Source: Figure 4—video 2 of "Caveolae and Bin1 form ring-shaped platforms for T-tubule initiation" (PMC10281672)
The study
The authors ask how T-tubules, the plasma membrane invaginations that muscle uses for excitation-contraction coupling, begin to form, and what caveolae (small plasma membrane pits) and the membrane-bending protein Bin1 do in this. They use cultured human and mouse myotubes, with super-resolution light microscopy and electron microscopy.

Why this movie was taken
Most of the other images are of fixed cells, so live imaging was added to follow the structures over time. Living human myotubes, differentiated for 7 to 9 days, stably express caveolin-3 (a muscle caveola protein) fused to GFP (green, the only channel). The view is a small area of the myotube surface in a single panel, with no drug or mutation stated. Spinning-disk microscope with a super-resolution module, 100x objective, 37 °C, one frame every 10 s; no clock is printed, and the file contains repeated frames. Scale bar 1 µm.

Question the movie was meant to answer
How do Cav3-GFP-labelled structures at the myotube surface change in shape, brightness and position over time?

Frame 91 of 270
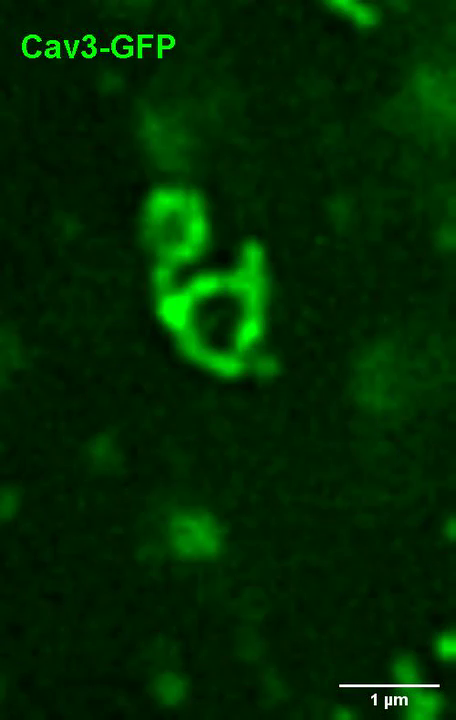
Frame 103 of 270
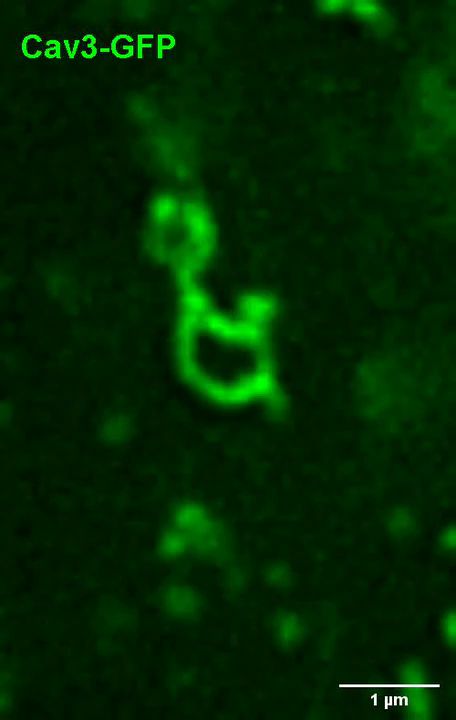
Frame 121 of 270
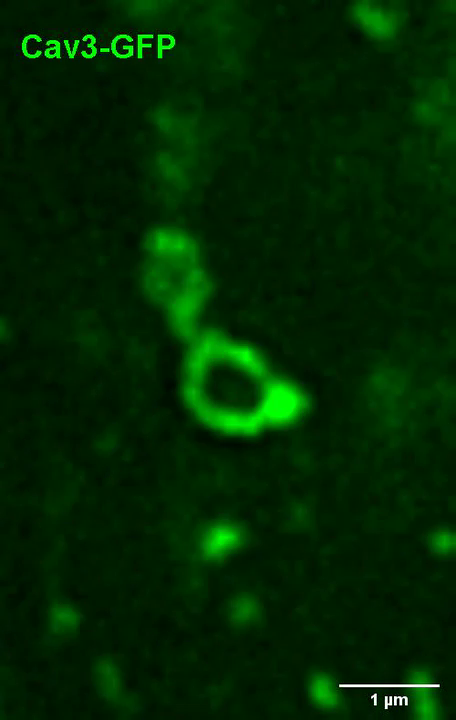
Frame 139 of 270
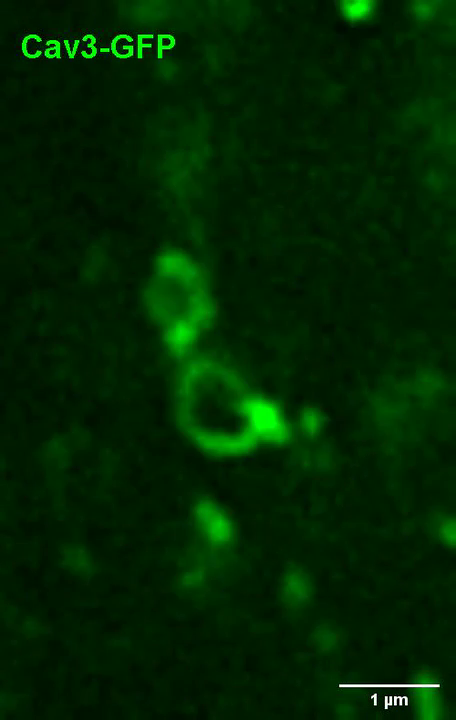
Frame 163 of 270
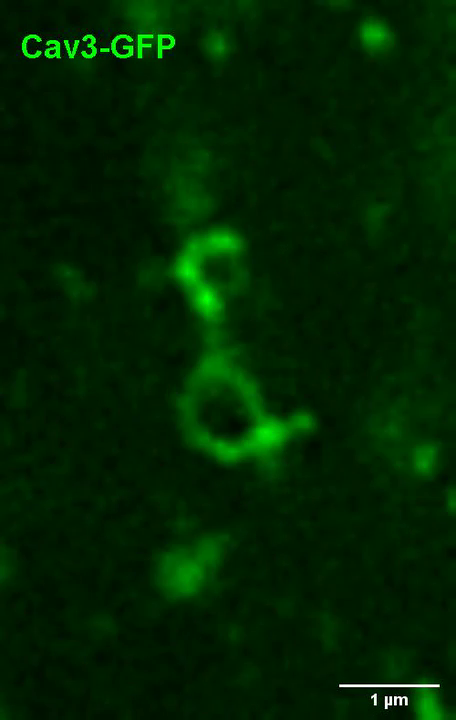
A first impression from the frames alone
Dense Cav3 accumulations disperse just as a neighbouring linear element is drawn out, three times. Seen: the bridge-corner wedge (91-99) is gone when the bridge is taut and forked (103). The saturated rim knob (121-145) is lost as a stalk to the neighbouring spot appears (153-160). The compact bright knob at 244 is gone when straight bars appear (251), followed by the long process (259). Between these, Cav3 re-gathers when the ring looks relaxed (107 to 121). Established: caveolae can flatten and buffer membrane tension in other cells and in muscle. Inference: the dense spots may be folded caveolar reservoirs that are spent to supply membrane for extension, so a bright knob could predict outgrowth. The hook at the stretched tip at 67 is a counterexample, because there density rises during stretch.

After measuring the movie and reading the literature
Bright caveolin spot thins as tubule stretches
In two of four examined lengthening episodes on two muscle-cell rings, a bright caveolin patch that was there beforehand dimmed as a tubule grew; the authors already report that the bright patch comes first, and why it dims is untested.

What could not be tested comes first. Nothing here measures membrane supply, tension or depth, and the bright pixels are clipped for the first half of the movie. The reader's mechanism, folded caveolae spent as membrane, is therefore untested.

Caveolae gather into rings on cultured muscle cells, and tubules grow out of them. The reader saw dense Cav3 patches disperse three times as a neighbouring line was drawn out. One of three holds. From frame 241 to 259 a knob falls from 197 to 99 while reach grows from 75 to 190 px, about 0.8 to 1.9 um. Summed signal ends 6% lower after a 24% rise in between, and the image becomes less sharp, so a focus change may contribute. From 145 to 151 the knob is lost but nothing lengthens, the rest of the structure dims too, and the stalk was already joined at 127; loss of focus or detachment fits better. From 97 to 103 the change lies in clipped pixels during a 0.41 um jump of the ring.

Other cases go against the idea. A wedge disperses at 43-49 without extension, and a knob returns at 265 while the process lengthens further. Across the movie, peak and reach are weakly opposed in the same step, beyond chance in 3 of 6 settings, with no lead by the knob.

The one other Cav3 movie repeats it once. A bright pole is present for about 80 s, a tubule grows from it, peak drops from 206 to 127 as length goes from 1.38 to 3.21 um, total rises 12%, and the peak recovers on retraction. But over that whole trace peak and length changes are uncorrelated in the same step (-0.09), total rises with length (0.54), and a later extension loses signal. Thus 2 of 4 examined episodes, on two rings, show a pre-existing bright pole that thins during extension. Bin1 movies were viewed only.

The paper already reports bright Cav3 spots before the tubule at its site, arrows this knob in Figure 4B, and proposes that caveolar material diffuses along or leaves the tubule. Spreading of existing label is the reading I prefer, at about even odds. Membrane buffering by caveolae is established in myotubes under imposed stress and proposed after wounding, but its role here is conjecture. What is left as new is a small intensity-length measurement with counterexamples. Many rings, unclipped 3D stacks, a membrane dye and a tension change would decide.

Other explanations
(a) Folded caveolae flatten under tension and donate membrane (reader's idea), about 8%, untested. For: caveolae buffer tension in human myotubes under osmotic shock (PMC6488599). Against: no tension or membrane readout; similar total Cav3 is equally expected from plain spreading; event 2 shows loss without lengthening and no gain in the rest of the ring.
(b) Focus change or tilt, about 25% as a main contributor overall, about 50% for event 2. For: signal leaves the plane in event 2; sharpness falls in events 2 and 3. Against: upper ring nearly steady in event 2 (430k, 452k, 464k); video 1 keeps its total during the tubule.
(c) Scission or endocytosis of the knob in event 2, about 25% for that event: 105k of the 141k loss is from the knob disc.
(d) Clipping plus bleaching: likely contributes to event 1; bleaching of about 7% in 30 s cannot explain the halved peak in event 3.
(e) Coupling between the mask threshold and the peak: absolute thresholds leave a weak negative trend.
(f) Chance pairing in a ring that constantly changes shape, about 15%: few events, no consistent lag, no same-step correlation in video 1.

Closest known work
Nearest, opened: PMC10281672 (source): same movie, spot precedes tubule, model of diffusion or removal. Left as new: only an intensity-length measurement on two extensions, with the counterexamples. PMC10281668 (Insight, passages opened): summary. PMC6488599 (opened): caveolae buffer tension in human myotubes under imposed shock; no rings or tubules. PMC5640515 (opened): caveolar clusters as possible stretch reserve, not muscle; authors caution that buffering is not proven as sole cause. PMC10831942 (opened): Cav3 and cavin1 clusters break up on wounding of muscle cells, proposed to release surplus membrane; repair, not tubules. PMC5552771 (search abstract only): caveolin-1 density falls under hypotonic stress. Lo et al. 2021 (not opened; cited in the source): cavin4 recycles caveolae from T-tubules.

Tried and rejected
Lagged correlation of peak with reach and skeleton length, relative and absolute thresholds: weak at lag 0, no lead. The same in video 1: null at lag 0. Intensity budgets: loss in event 2, net -6% with a +24% swing in event 3. Stalk percolation: stalk predates knob loss. Clipping, bleaching, repeated frames, wide window and sharpness checked; focus change not excluded. Ring centres read by eye.

